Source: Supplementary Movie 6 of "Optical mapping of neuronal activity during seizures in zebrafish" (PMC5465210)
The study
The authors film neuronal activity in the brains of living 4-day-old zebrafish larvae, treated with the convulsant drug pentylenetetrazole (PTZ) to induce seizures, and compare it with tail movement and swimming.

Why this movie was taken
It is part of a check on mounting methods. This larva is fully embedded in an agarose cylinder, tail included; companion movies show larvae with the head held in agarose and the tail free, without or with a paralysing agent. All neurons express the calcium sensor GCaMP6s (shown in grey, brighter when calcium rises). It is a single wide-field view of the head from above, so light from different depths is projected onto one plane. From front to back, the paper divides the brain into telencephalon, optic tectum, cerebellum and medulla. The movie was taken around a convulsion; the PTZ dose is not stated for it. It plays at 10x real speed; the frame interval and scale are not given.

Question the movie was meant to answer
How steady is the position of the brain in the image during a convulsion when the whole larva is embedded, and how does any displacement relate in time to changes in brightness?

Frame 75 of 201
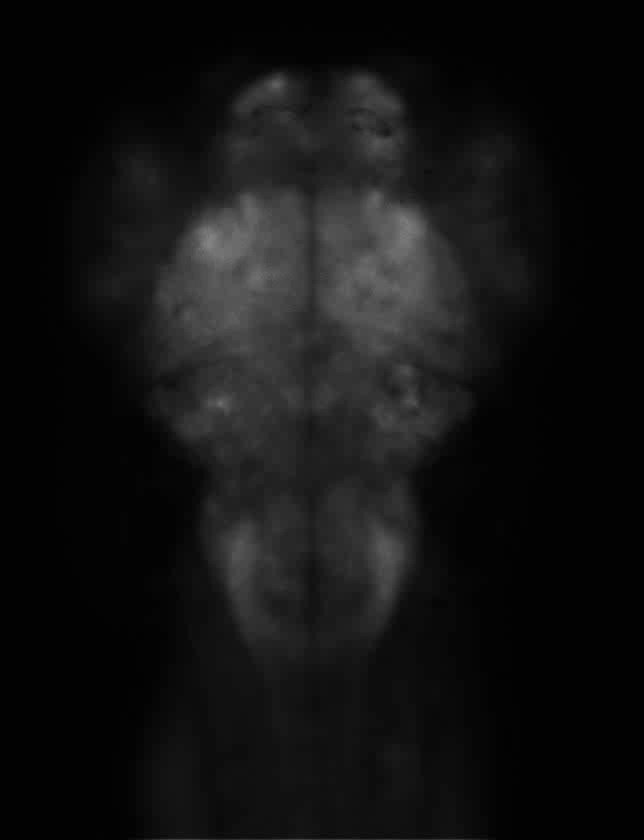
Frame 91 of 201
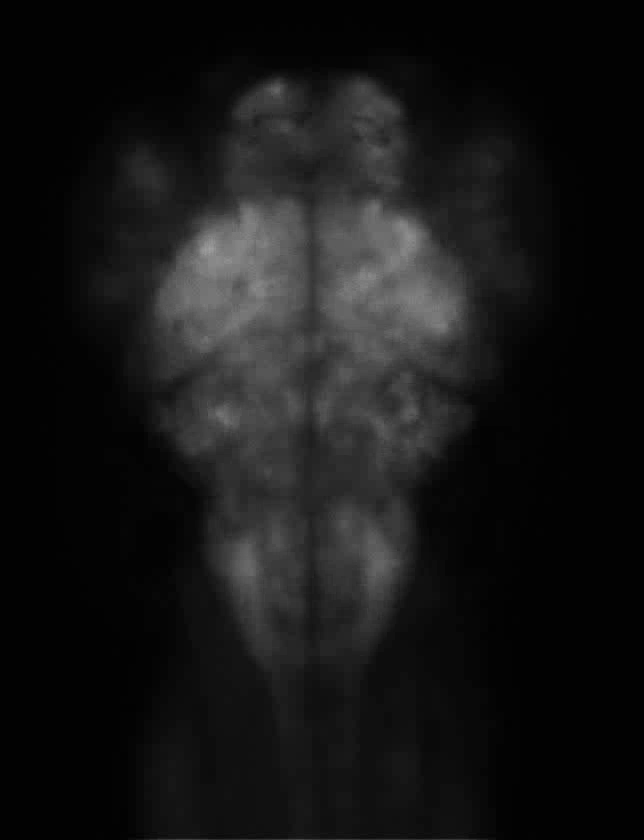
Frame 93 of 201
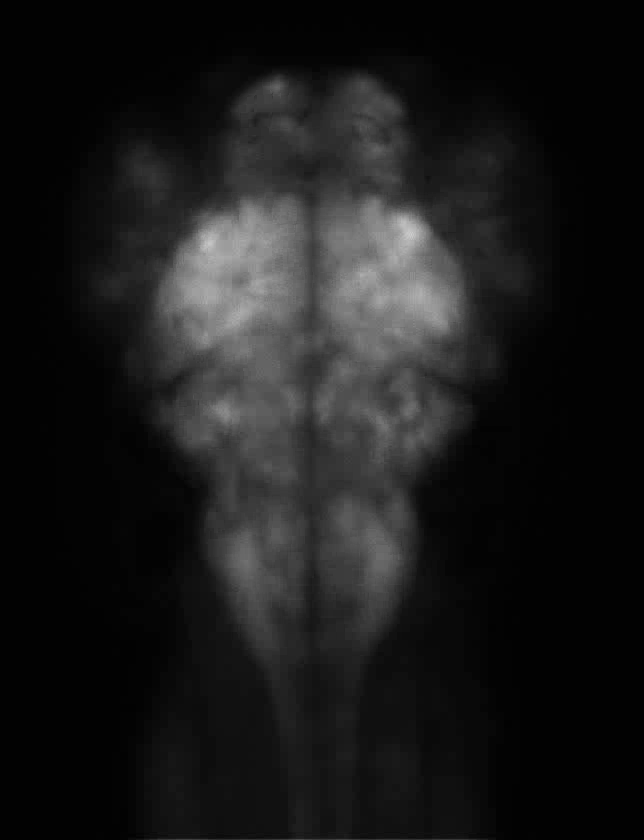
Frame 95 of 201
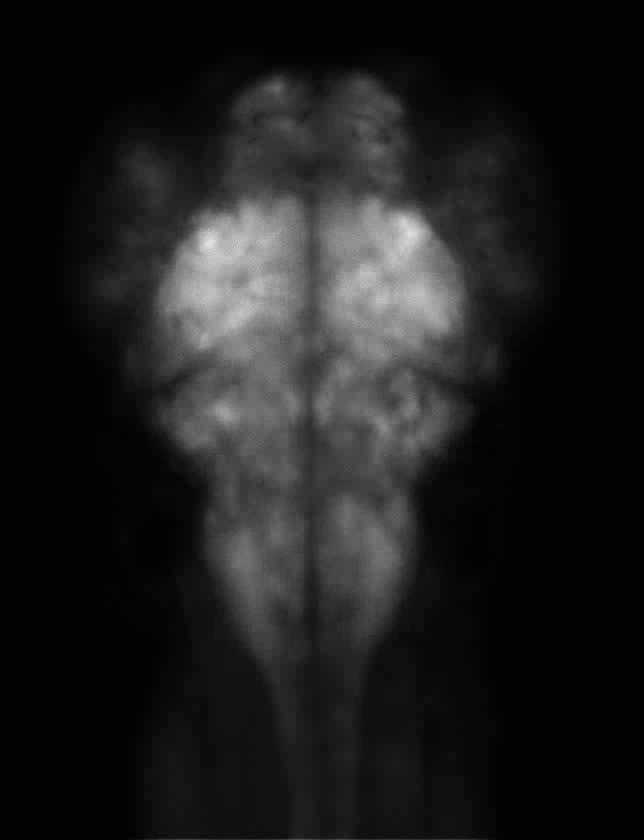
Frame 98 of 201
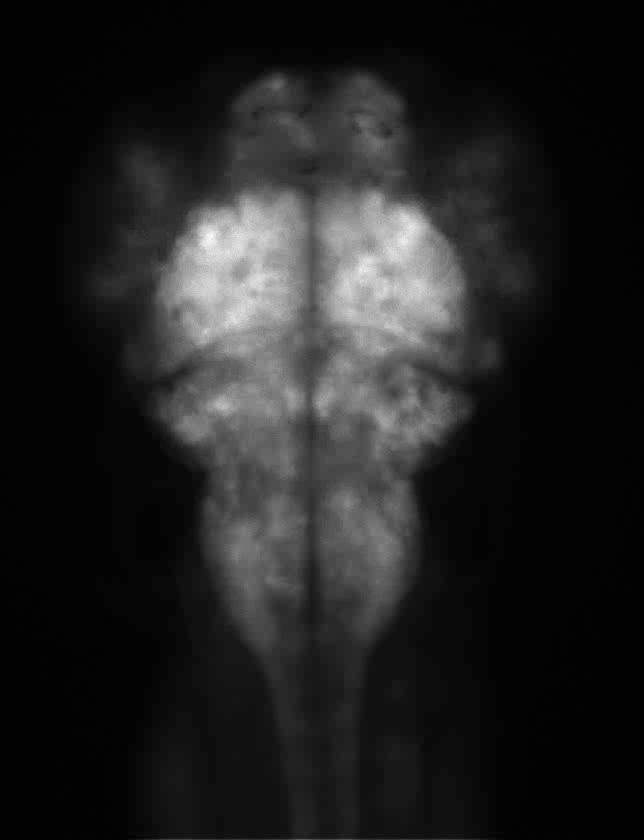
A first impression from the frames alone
The active part of the medulla switches from lateral columns before the convulsion to paramedian groups during and after it. Seen: from about 69 to 91 two lateral columns form a bright U around a dark medial core. During the plateau and decline (about 109-133) the pattern reverses: paramedian rostral patches on both sides stand out while the lateral columns dim first. The notes report the lateral lead and early lateral emptying, but not that the map inverts. Inference: a preparatory or sensory lateral population may give way to a separate medial population, perhaps including reticulospinal neurons, during motor output. Alternatives are a change in head pitch that exposes a different depth, different calcium clearance in the two populations, or depolarisation block laterally.

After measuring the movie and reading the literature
Side columns of medulla light first, fade first
In one embedded fish larva, two side columns of the hindbrain brightened before a drug-induced convulsion and faded before the middle did; the columns stayed bright while everything else caught up, so this is a staggered rise and fall in one recorded event, not a shown hand-over from one cell group to another.

The full sequence described by the first reader, columns first and then middle, occurs in one of four events examined. Neither event of Movie 7 shows the lateral lead, and the cell types behind the pattern cannot be tested here.

In Movie 6 itself the observation is sound. Before the convulsion, two caudo-lateral columns of the medulla brighten on both sides while the middle stays dim. By frame 86 they have gained half of their eventual signal, rostral paramedian patches about 15% and medial tissue at the same level 25%. At frame 121 the order is reversed: paramedian dF/F near 2.9, medial near 2.0, columns 1.3. The columns reach half-fall first (frame 132, against 138-139 and 143). This survives restriction to the compressor's refresh frames and 300 displaced ROI sets.

"Switch" is too strong. The columns double their signal again during the convulsion; other tissue grows more and lasts longer. At matched rows raw brightness falls only to parity. The early zone also includes a caudal midline patch, and the spinal cord fades as early as the columns, so part of the pattern is a tail-to-head gradient. The paramedian trace resembles tectum and cerebellum, which suggests the general ictal wave rather than a dedicated motor group.

Head tilt was the main worry, because the medulla moves about 10 pixels and the telencephalon about 4. The ratio rises and begins to fall while the head is still and goes on falling after it returns, although one steep step coincides with the first jolt.

Comparison movies agree only in part. Earlier lateral half-fall appears in all three other events: clear in the curarised larva (74-76 against 81 and 87), moderate in Movie 7's first event (79 against 84-85), marginal in its second (187-188 against 190-191). The curarised larva shows a lateral lead of one to three frames, within compression uncertainty. In Movie 7 medial medulla rises first, lateral peaks later, and lateral amplitude is not lower. ROIs there were chosen after seeing the timing maps.

Earlier end of firing, faster clearance and depolarisation block remain inseparable, and wide-field light mixes depths.

The source paper treats the medulla as one region, or two halves, and in the parts read does not report this. The nearest opened paper reports caudal hindbrain most active before seizure and rostral hindbrain during it (PMC6124808). What is left as new is the lateral-medial difference within one event, in one larva. I judge it a modest new case of a known kind.

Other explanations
1. Change of head pitch or focus. For: medulla and cerebellum move about 10 px, telencephalon about 4, so there is tilt or stretch; the ratio dips at the jolts f109 and f114, and part of its steepest fall (1.31 to 1.15, f90-91) coincides with the first jolt. Pitch itself was not measured. Against: dips recover, the change spans still periods, early fading recurs in the curarised larva. As main cause 0.1; as contributor around f91-95 likely.
2. Different calcium clearance or buffering. For: f120-132 fall constants lateral 25, medial 30-32, paramedian 40 frames; by f130-160 they converge to 21-25. Cannot give the early lead. Contributor to the fade, 0.3.
3. Lateral depolarisation block: not separable from earlier end of firing with calcium alone. 0.1.
4. Out-of-focus light from bright tectum/cerebellum raising the paramedian patches: waveforms are alike. Against: row-matched medial tissue also lags the columns. Contributor, 0.25.
5. A purely rostrocaudal gradient: cord falls at f133 like the columns, and the early zone includes the caudal midline. Against: lateral differs from medial at the same rows. Contributor, 0.4.
6. Compression artefact: refresh-grid frames agree; 0.03 for the Movie 6 pattern, but it limits onset lags in Movies 6-8.

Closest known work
Nearest: PMC6124808 (opened by keyword), single-slice light-sheet of PTZ larvae. Its S2 Fig legend says caudal hindbrain/rostral cord has the highest overall activity before seizure and rostral hindbrain the highest broadband power during seizure. Same: caudal, then rostral hindbrain. Left as new: the lateral/medial split at matched rows and the timing inside one event. Only the legend was read, not the figure.
PMC6707163 (opened by keyword): preictal increase mainly in tectum and cerebellum, no significant increase in active brainstem neurons. Differs, and speaks against a general early medulla.
PMC6424556 (opened by keyword): anterior-to-posterior spread, hindbrain as one bilateral pair. Movie 7 is closer to this than Movie 6.
PMC9139036 (opened by keyword): same laboratory, light-sheet, hindbrain one region; preictal midbrain-hindbrain correlation.
PMC6134141 (opened by keyword): medial glycinergic stripe locked to swimming; no seizures.
PMC7829467 (opened by keyword): fixed-tissue activity map, no time course.

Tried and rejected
Rejected as main cause in Movie 6: movement (registered traces, still periods), compression refresh (refresh-grid frames), ROI choice (300 jittered placements, row-matched medial ROI), saturation, and a single waveform with regional gain (residual changes sign). Not rejected: rostrocaudal gradient, calcium clearance and scattered light as contributors; depolarisation block. Rejected as a general claim: lateral lead in every event (Movie 7 opposite in 2 of 2). Movies 1 and 4 inadequate. The first registration attempt failed on a function argument and was replaced by a check.

